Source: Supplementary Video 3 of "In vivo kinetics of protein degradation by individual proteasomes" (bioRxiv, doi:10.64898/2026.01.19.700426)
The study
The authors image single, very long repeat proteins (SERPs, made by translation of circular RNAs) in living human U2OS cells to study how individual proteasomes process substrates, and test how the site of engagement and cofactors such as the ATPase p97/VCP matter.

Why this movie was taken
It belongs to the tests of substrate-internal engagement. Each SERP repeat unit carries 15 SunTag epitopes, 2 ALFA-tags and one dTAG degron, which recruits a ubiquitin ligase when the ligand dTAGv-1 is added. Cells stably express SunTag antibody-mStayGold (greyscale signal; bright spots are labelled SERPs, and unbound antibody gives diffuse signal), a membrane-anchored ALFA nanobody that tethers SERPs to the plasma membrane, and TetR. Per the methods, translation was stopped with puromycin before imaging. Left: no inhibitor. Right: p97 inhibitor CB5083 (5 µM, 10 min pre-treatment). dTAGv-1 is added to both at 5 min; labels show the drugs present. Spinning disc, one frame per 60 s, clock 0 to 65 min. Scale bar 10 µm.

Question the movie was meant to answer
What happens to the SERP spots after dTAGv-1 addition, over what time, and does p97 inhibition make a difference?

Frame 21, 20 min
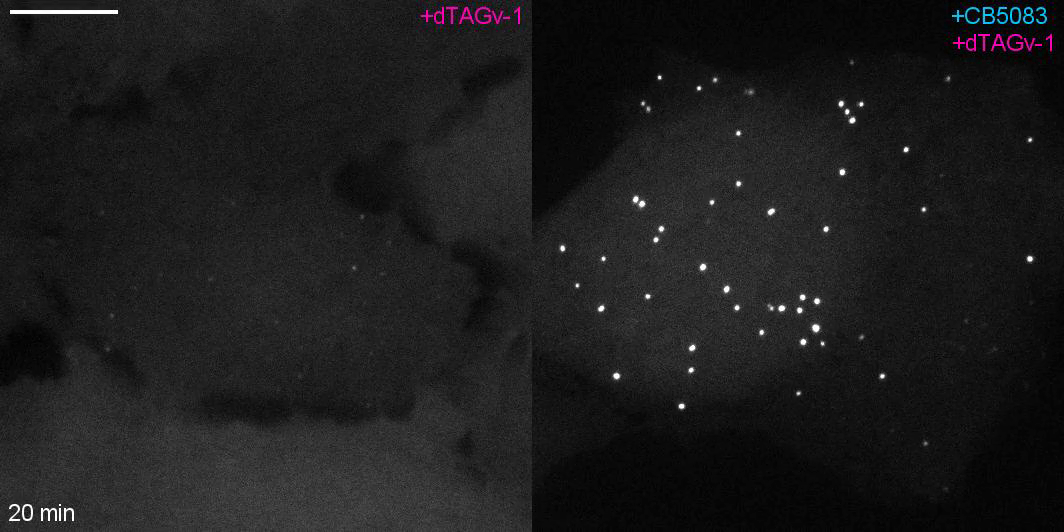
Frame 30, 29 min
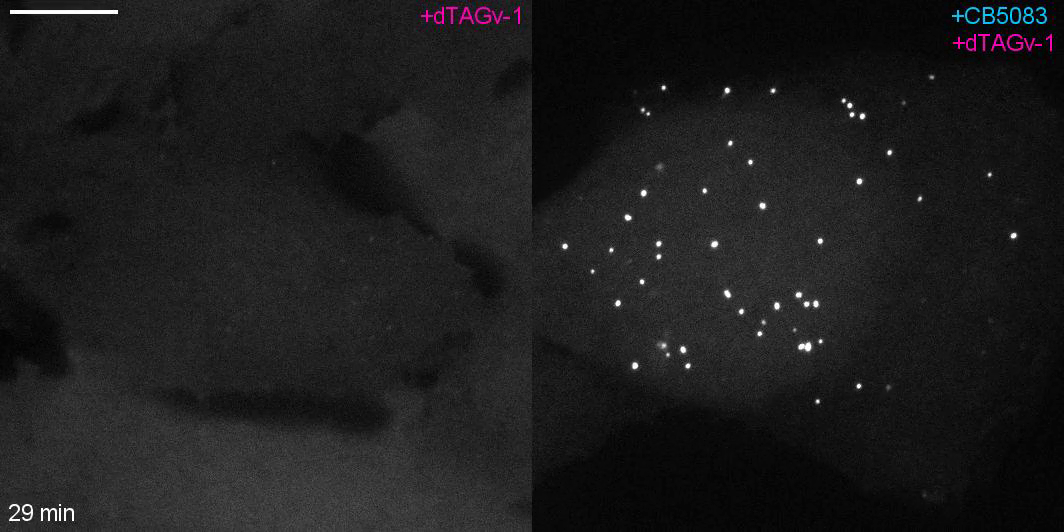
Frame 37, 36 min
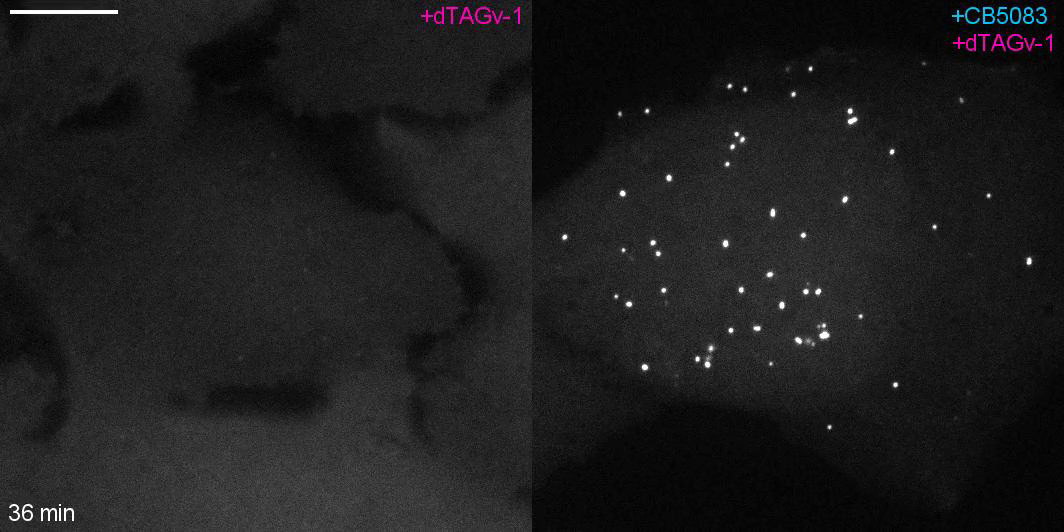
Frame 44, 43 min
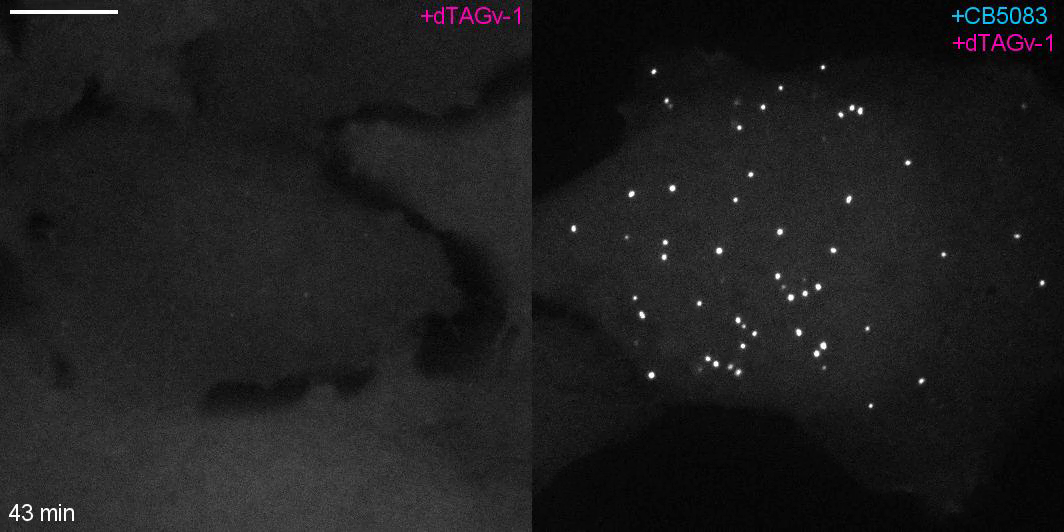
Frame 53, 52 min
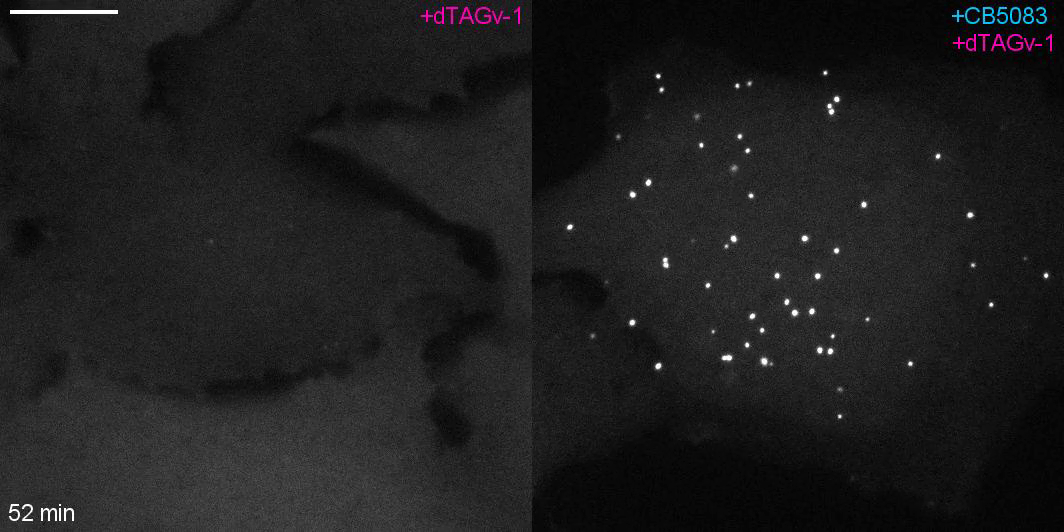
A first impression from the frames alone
One SERP appears to fade out alone despite p97 inhibition: a possible rare p97-independent degradation event. Seen: a dim, probably unsaturated SERP stays near one position from about 31 to 37 min, looks weaker at 39-42 min, is faint and hazy at 44-46 min, and is not evident at 48 min. Nearby SERPs, including another dim one and the bright pair, stay visible. Known: a loose end or unstructured segment can let proteasomes engage without p97, and the background notes describe end-engaged SERPs fading over roughly ten minutes. Inference: this could be one chain engaged at an end or at a rare loose segment. The notes treated the treated cell as an essentially uniform block, so one isolated gradual loss would change 'no engagement' to 'rare engagement'. Slow departure from the focal plane is a serious alternative, because the spot also becomes hazy and a gap later opens near this side of the cell.

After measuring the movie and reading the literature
One protein chain fades despite p97 block
In one cell where the unfolding enzyme p97 was inhibited, one labelled giant protein stayed steady for about 25 minutes and then lost its brightness over about 12 minutes while its in-focus neighbours did not, which resembles digestion by a proteasome, although this is a single event and its cause was not tested.

What cannot be tested comes first. This is one event in one p97-inhibited cell. No proteasome inhibitor, no inhibited cell without dTAGv-1, and no z-stack is available, so the cause of the fade is an inference.

What is seen is firm. A SERP near the left of the inhibited cell had steady fluorescence from clock 11 to 35 min (3380 +/- 166) and then lost it over about 12 min. Nothing remained in its place at frames 49-55. The first reader feared defocus because the spot seemed hazy. Its fitted width was 1.42 px before and 1.28 px during the fall, like other dim stable spots. A wide aperture fell with the narrow one, and nine other SERPs kept 0.88-1.08 of their signal. In the uninhibited cell, known digestion also appears as fading without widening. By contrast, a second dim SERP that drifts to the cell margin later fades while widening, and was not counted.

Some measurements are less tidy. The first step is a 24% drop, frames 42-44 are almost flat, linear and exponential fits are equal, and the wide-to-narrow aperture ratio rises slightly. A faint haze at frame 37 and a moving dim speck at frames 55-59 are probably other objects. Only 20 tracks span nearly the whole movie, so the count is 1 clear fade in 21 chains, not in all of the roughly 50 visible.

The most likely biology (about 60%) is a proteasome digesting this chain from an end. The paper shows terminal degradation is unaffected by CB5083, with a similar plateau-then-fall trace, and that proteasome inhibitors stop decay in its terminal assays. Residual p97 activity and ordinary turnover without ligand would look the same: the paper's no-ligand control itself drops to about 0.89 in an hour.

The paper states that inhibition 'completely blocked' internal degradation. Its field average falls to about 0.82 with overlapping bands, and single dTAG-plus-CB5083 traces were not found. p97-independent degradation through loose ends is known in vitro and in human cells (PMC6340886, PMC12552062). What remains new is one example in this condition. It does not overturn the paper's conclusion. Scoring single-chain losses in the existing CB5083 fields, with and without dTAGv-1 and with marizomib, would decide whether it is rare ligand-driven engagement or background.

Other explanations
(a) Moving out of the focal plane: about 20%. For: slight rise of wide/narrow ratio, some irregular steps, no z-stack. Against: narrow width, wide aperture falls too, neighbours constant. A case that looks like defocus is track 24, which moves to the cell margin at f49-60 and falls 2560 to 1000 as sigma rises 1.38 to about 1.75, its neighbour track 8 falling too; it could itself contain some digestion. (b) Residual p97 activity allowing internal engagement: part of the 60%, not separable; the paper offers incomplete inhibition for another assay. The steep first step and haze at f37 could be a fragment leaving, but no second stable spot was seen. (c) Ordinary background turnover not needing dTAGv-1: also within the 60%; the paper's no-ligand control falls to about 0.89 in 60 min (Fig. 5j), though that average may include bleaching. (d) Bleaching or antibody loss: rejected, neighbours are constant. (e) Tracking swap: unlikely over the decay; earlier identity is less certain. (f) Autophagic uptake, loss of tether, other: about 20% together with unlisted causes.

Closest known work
Nearest: the source preprint 10.64898/2026.01.19.700426 (opened), which already shows single-SERP decay under CB5083 from termini; what is left is one single-SERP example in the dTAG+CB5083 condition, where only field averages are given. PMC12552062 (opened, passages): in human cells Ub-GFP needs p97 and Ub-GFP with an unstructured tail does not; same principle, bulk, inhibitor NMS-873. PMC6340886 (opened, passages): with yeast proteins in vitro, a compact substrate is not degraded by the proteasome alone but a tailed one is; same principle, not single-molecule or in cells. Searches 23-25 and 29 gave nothing nearer in titles and openings; those other papers were not opened.

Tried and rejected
Reader's haziness: not found, the spot is narrow. A stable second fragment at onset: not seen, only a faint haze at f37. Other single fade-outs: track 24 fades but widens, so not counted; tracks 16 and 41 end in crowded or hazy surroundings and do not show a fade to zero; abrupt steps in 13, 25, 45, 50 look like crossings or swaps but were not checked one by one. Spot count stays 44-57, too coarse to reveal one loss. My first draft counted 59 track pieces as the denominator; this was too generous and is narrowed to 21. No conversion to amino acids: the calibration is not in the movie.

